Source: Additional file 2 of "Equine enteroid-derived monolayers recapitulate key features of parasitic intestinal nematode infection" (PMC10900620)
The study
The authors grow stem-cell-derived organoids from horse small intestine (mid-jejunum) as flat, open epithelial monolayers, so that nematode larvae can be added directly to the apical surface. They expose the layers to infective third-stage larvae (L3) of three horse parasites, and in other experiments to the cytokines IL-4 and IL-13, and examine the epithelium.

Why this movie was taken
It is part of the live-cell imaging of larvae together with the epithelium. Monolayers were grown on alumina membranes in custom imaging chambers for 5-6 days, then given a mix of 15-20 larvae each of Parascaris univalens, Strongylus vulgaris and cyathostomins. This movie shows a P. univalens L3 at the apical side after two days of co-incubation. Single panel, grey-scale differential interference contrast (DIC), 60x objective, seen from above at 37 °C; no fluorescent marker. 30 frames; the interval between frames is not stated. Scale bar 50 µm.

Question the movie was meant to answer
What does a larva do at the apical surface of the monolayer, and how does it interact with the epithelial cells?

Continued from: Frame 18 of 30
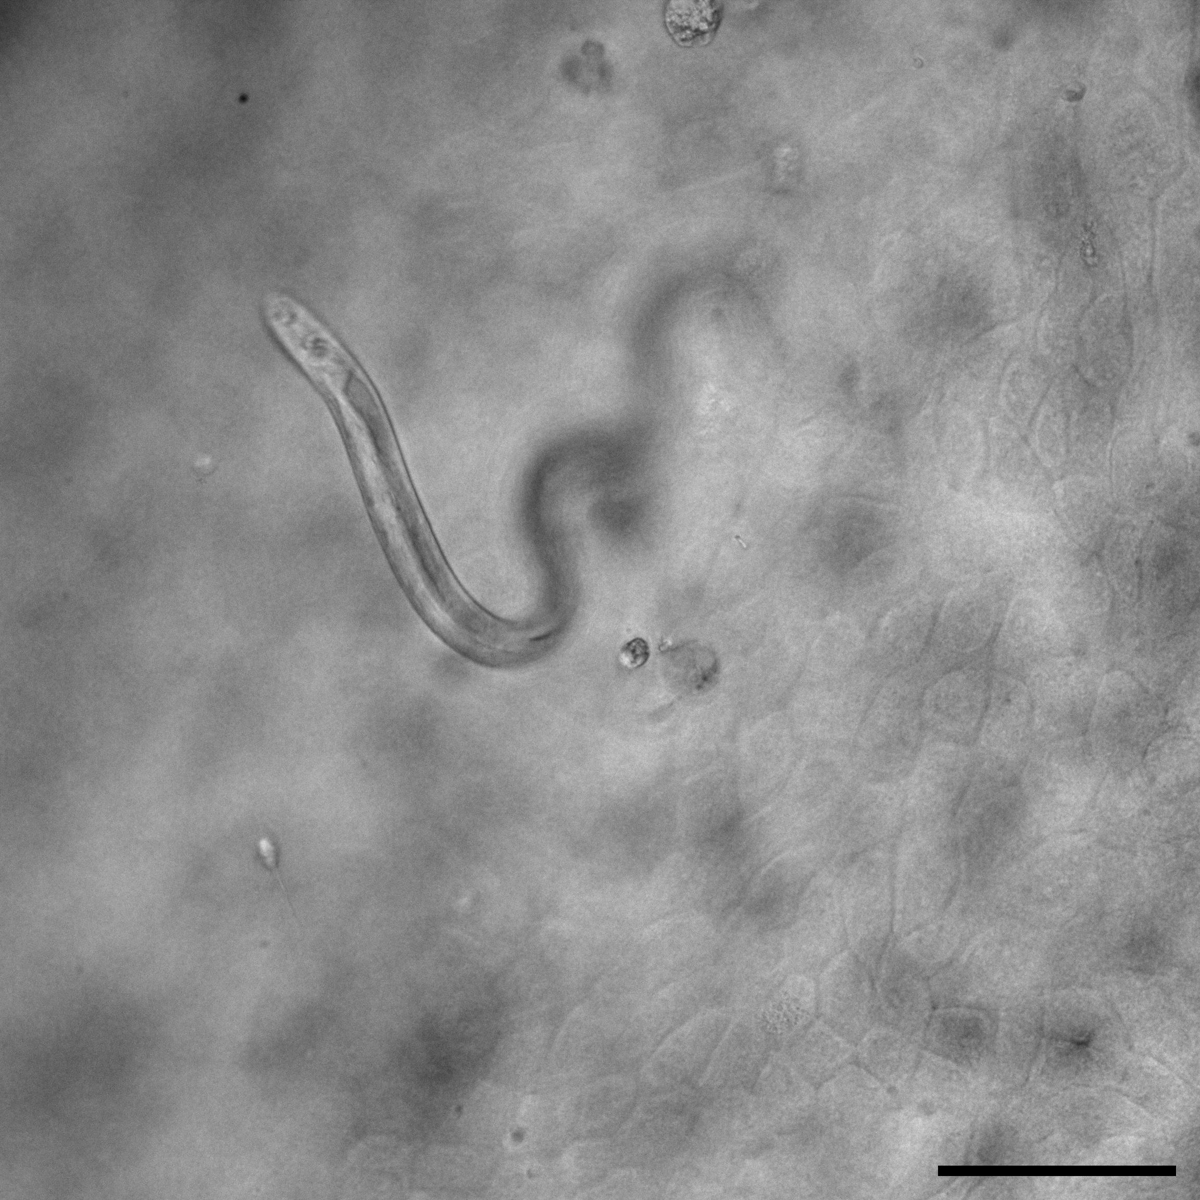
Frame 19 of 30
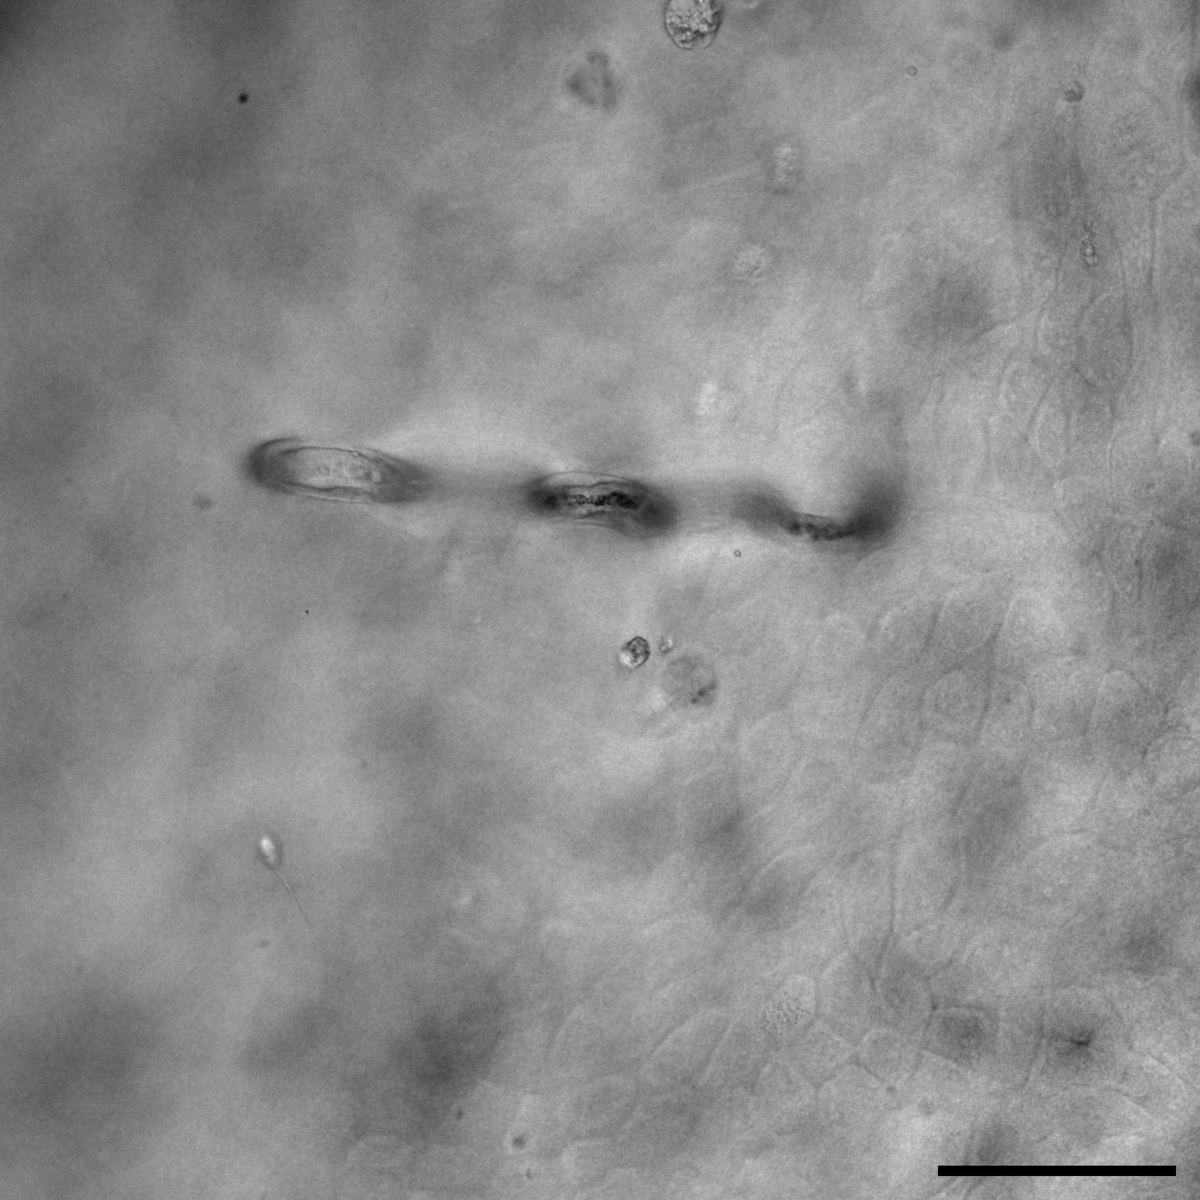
The larva has probably rolled about a quarter turn, so that its dorsoventral bends now run up and down relative to the sheet. What was a curve within the plane of view becomes a nearly straight line about 140 µm long, with three short sharp stretches roughly 50 µm apart and blurred body between them. These are probably successive bends returning to the same height, as expected if dorsal and ventral muscles shorten alternately in one plane. This is the strongest support so far for rolling, and favours raised bends over burrowing.

Two sharp stretches hold dark granules, probably intestinal stores, while the stretch farthest from the epithelium is clear. It may be the region behind the blunt end, but no tip is visible, so polarity stays open.

The small body stays put and the vacuolated cell shifts about 3 µm, consistent with stirring. Visible epithelial borders hold beside the larva's upturned, blurred end, with no entry seen, although contact beneath the worm cannot be judged.

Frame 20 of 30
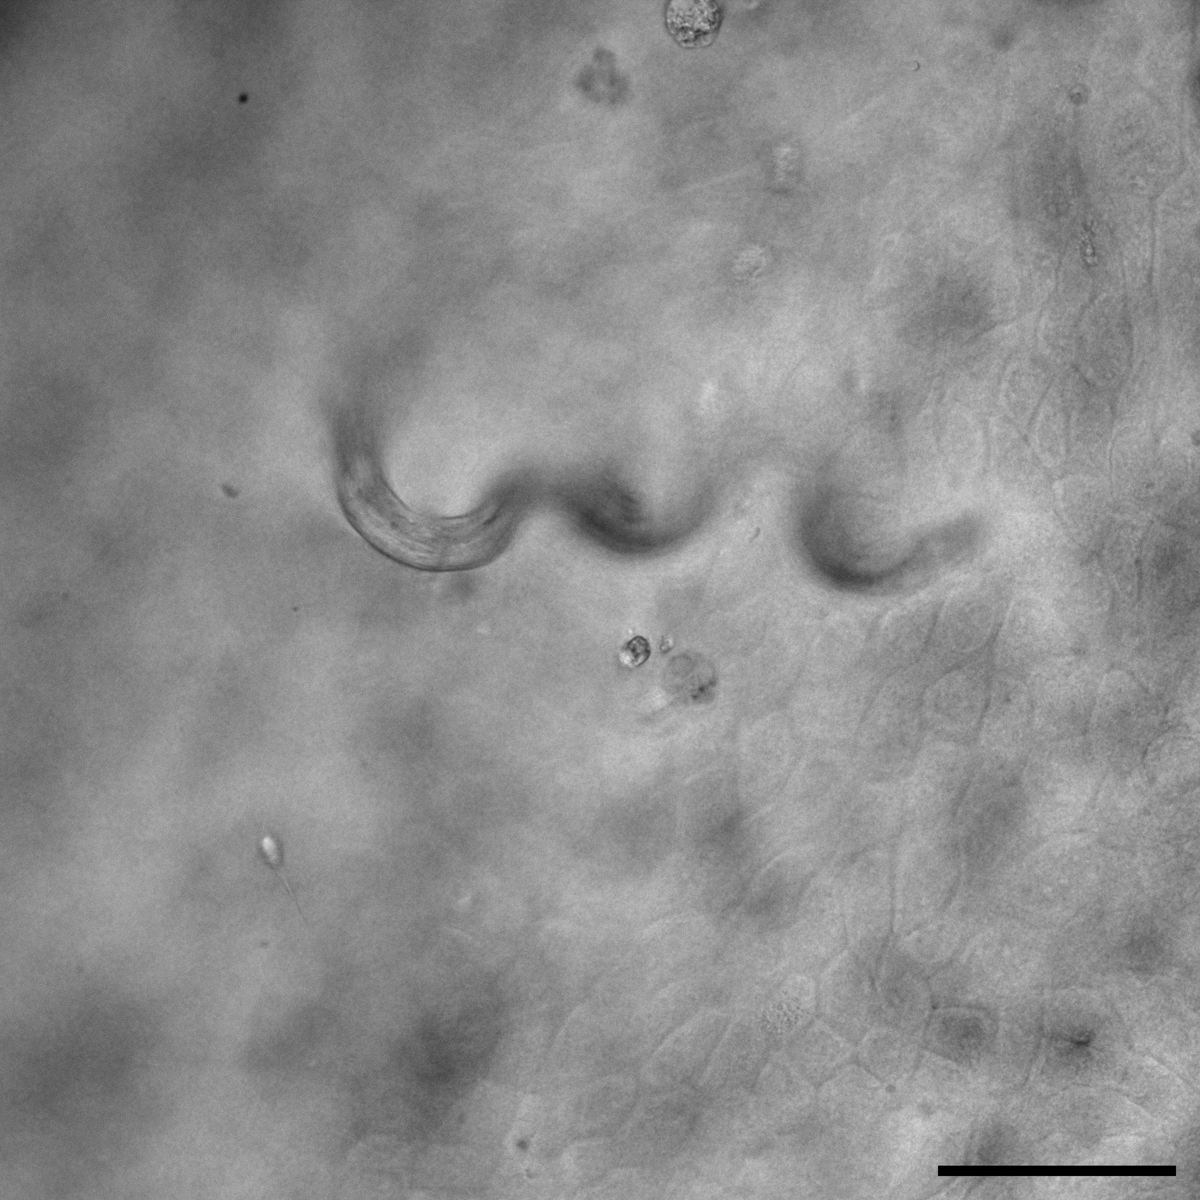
The larva has probably rolled back by about a quarter turn, so its alternating dorsal and ventral bends lie in the plane of the sheet again. The nearly straight line becomes a wave with three loops bulging the same way, about 45 µm apart, close to the roughly 50 µm between the sharp stretches before. That match supports my reading that those stretches were raised bends seen edge-on.

Both visible limits of the body lie nearly 20 µm closer to the epithelium. This could be a short advance, but hidden ends and redistributed bends could give the same result. Lengthwise lines, perhaps gut walls or muscle, fill the sharp loop farthest from the epithelium, while the granule-bearing mid-body blurs. No tip is resolved, so polarity stays open.

The small body and vacuolated cell barely move, so the roll does not push them. The blurred far end reaches the epithelial margin, where neighbouring borders persist, with no visible entry.

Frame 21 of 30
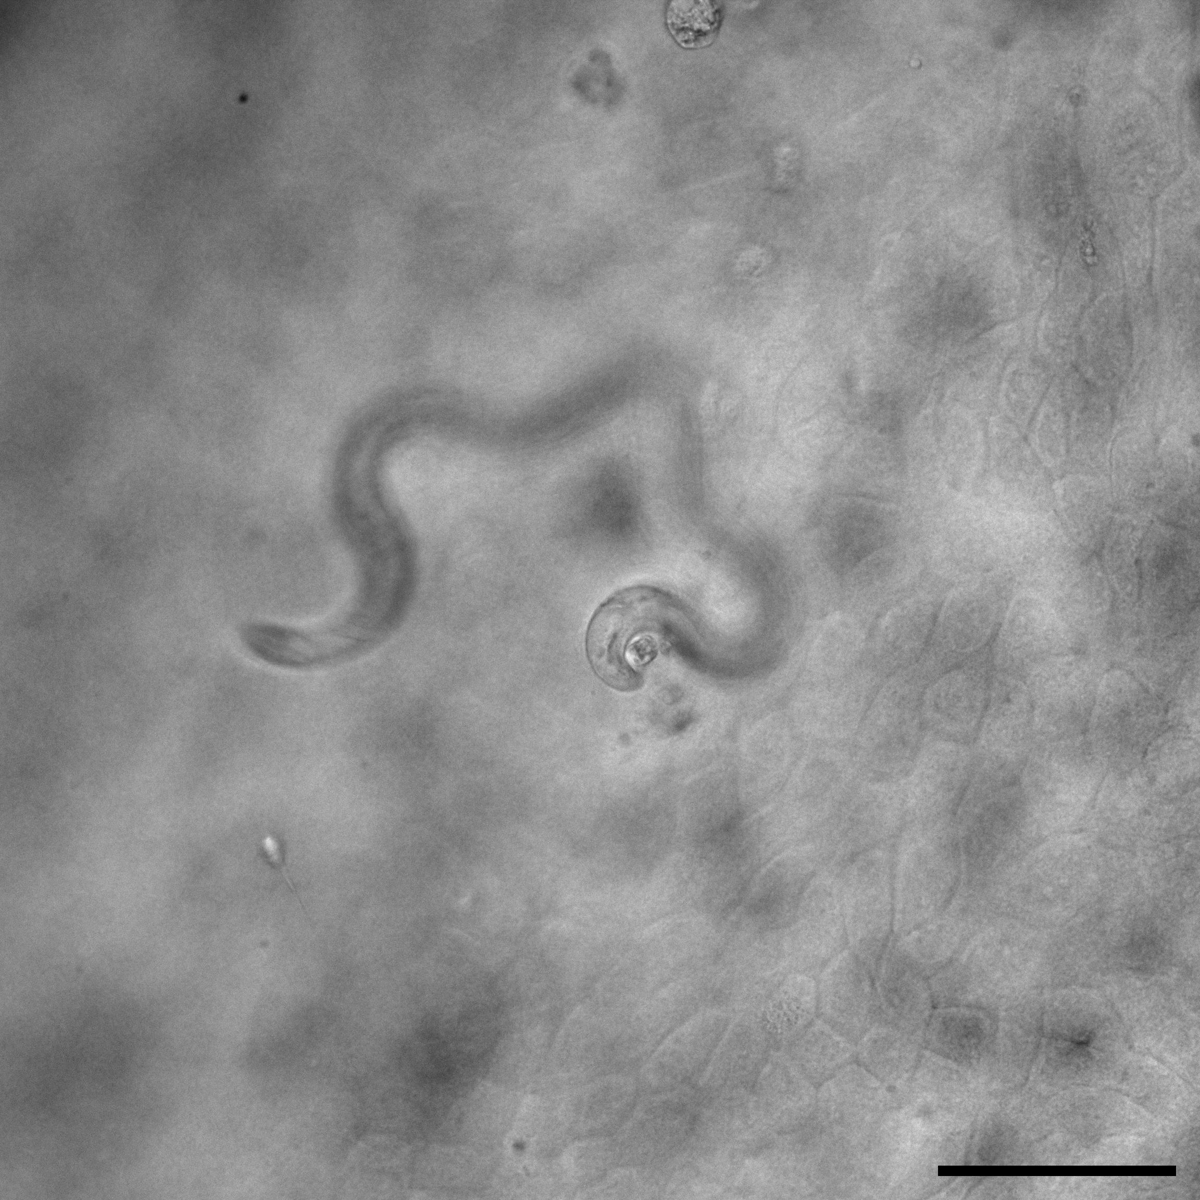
The larva abandons its regular wave for a wide arch and curls one end tightly. Its far end, which had reached the epithelial margin, comes back about 80 µm to the shed cells, so the possible short advance last frame was redistribution of bends. Longitudinal muscle probably shortens strongly on the inner side of the curl, while the rest of the body extends.

The curled tip wraps around the small granular body, which hardly moves, so the body is probably stuck down, or the larva only encircles it. Contact might prompt the curl, but chance would look the same. The vacuolated cell shifts about 8 µm, probably displaced by the tip.

Both ends now show on one continuous body, roughly 260 µm long. The oblique partition lies in the other end, about 20 µm from its tip, so that is the blunt end, and the curled end is the opposite one. The hook in frame 17 was the blunt end, so the two ends have come to the small body in turn, which argues against a response special to the mouth. Visible epithelial borders remain where the larva withdrew, with no sign of entry.

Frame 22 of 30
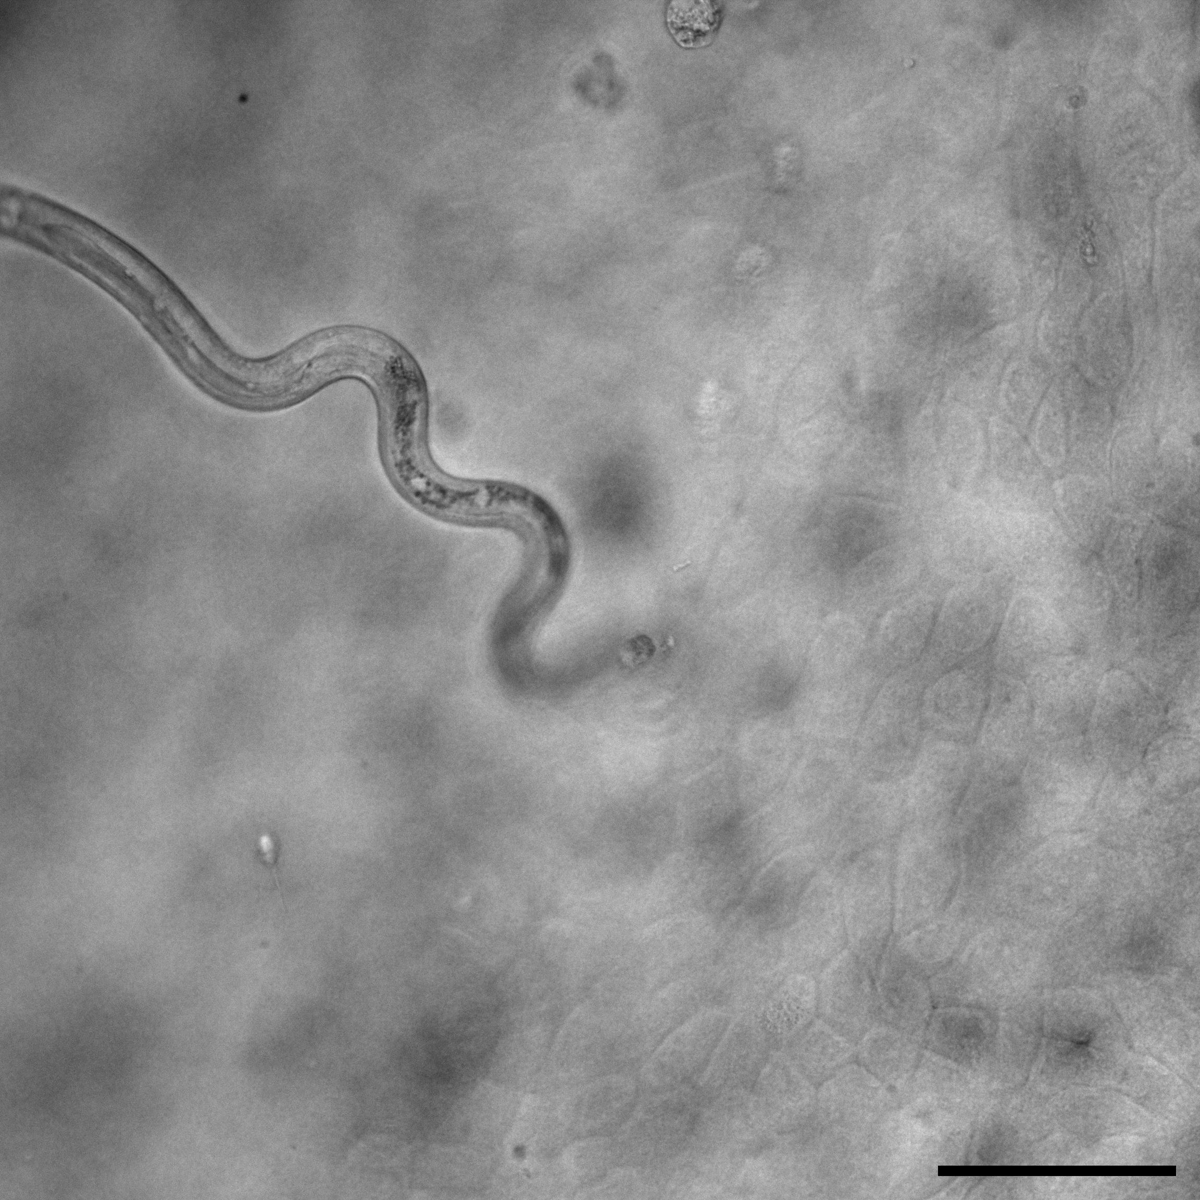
The larva releases its tight curl and straightens into a train of alternating bends, lying almost flat so that most of its body shares one focal plane. Muscle on the curl's inner side probably relaxes, and dorsal and ventral muscles shorten in turn. Its ends go from about 80 µm apart to at least 160 µm, with the blunt end swung out of view and the formerly curled end blurred near the small granular body. This is mostly extension away from the epithelium; whether it gained ground cannot be judged with one tip hidden.

The small body stays within about 1 µm, so the curl was not a grip strong enough to pull it loose. The vacuolated cell is gone from beside it; a blurred body of similar size now lies about 20 µm closer to the epithelium, so the uncurling tip probably swept the cell away and out of focus.

Granules again begin abruptly, about 100 µm from where the body leaves view, after a clear stretch with lengthwise lines. This repeats the boundary of frame 16 and fits pharynx meeting intestine, again favouring head for the blunt end, though no mouth is resolved. Visible epithelial borders hold.

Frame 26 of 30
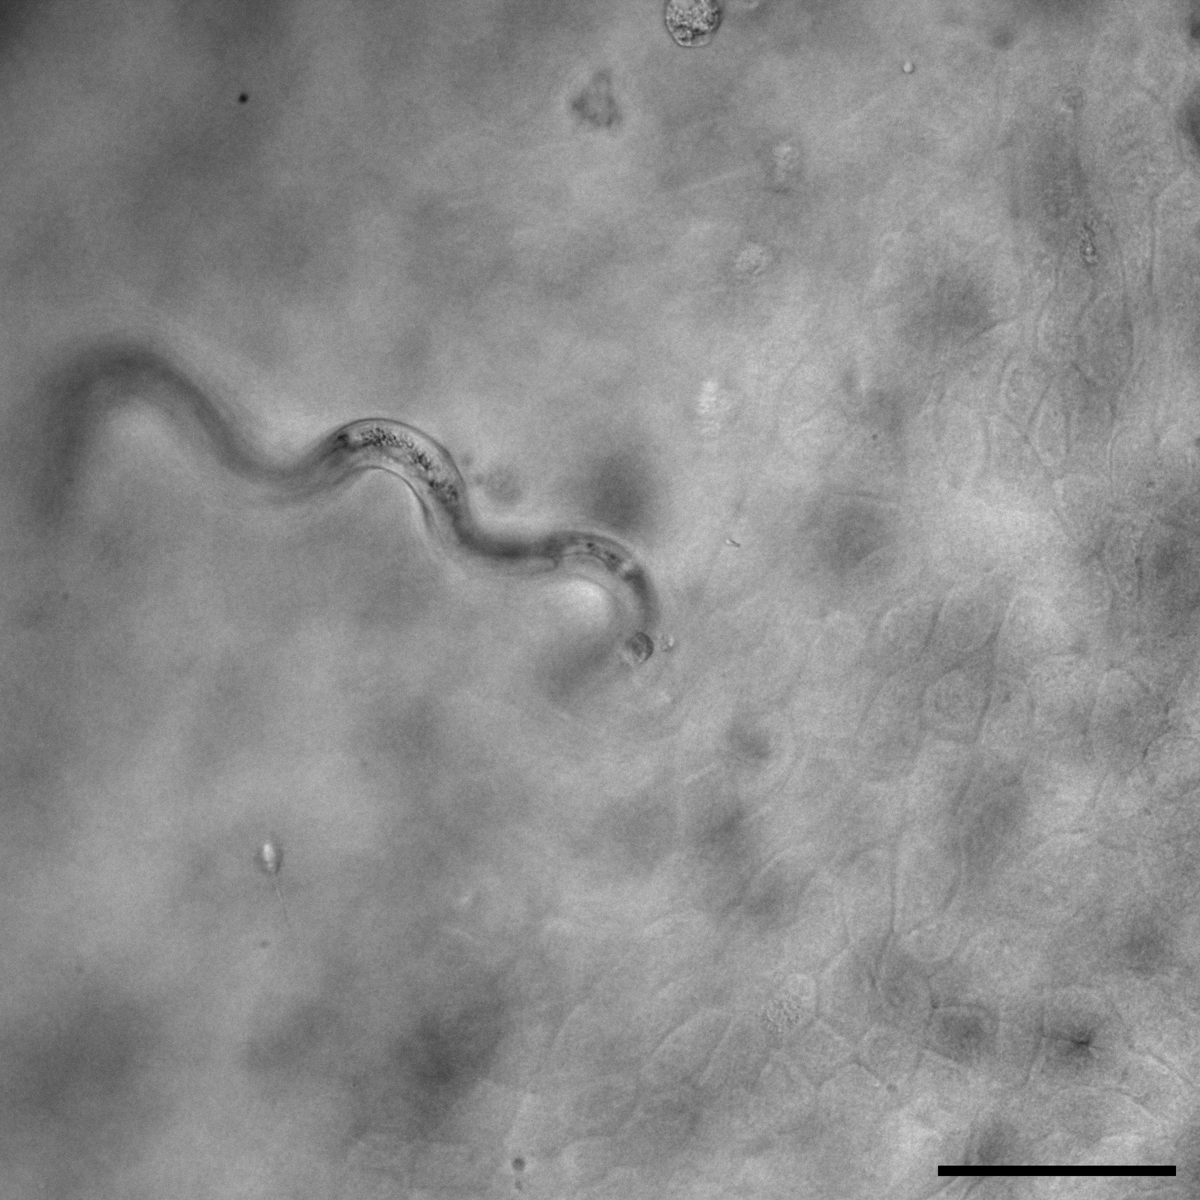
The larva runs through another cycle of bunching and extension without crawling away. Its blunt end curls back into view, and both ends then show sharply about 105 µm apart with the middle lost to blur. That fits an out-of-plane arch, with roll and muscle shortening probably acting together. The body next unfurls to about 170 µm between the ends, then bends and dips out of focus at both ends again. The granule-bearing region ends only about 20 µm from where it began.

The end farther from the blunt tip reaches toward the epithelial margin during extension and then swings back about 60 µm. Nothing holds it, and visible cell borders persist, so there is still no sign of entry. The small granular body stays put as the worm passes, consistent with its being stuck down, while the blurred body that is probably the vacuolated cell wanders about 5–15 µm between frames, as a loose cell would in stirred medium.

With the blunt tip visible, granules begin about 110 µm behind it, close to frame 16. This supports a stable internal landmark, probably the pharynx–intestine junction. When the tip is sharp in frame 24, fine lines run back from its end, perhaps a pharyngeal lumen, but no mouth is resolved.

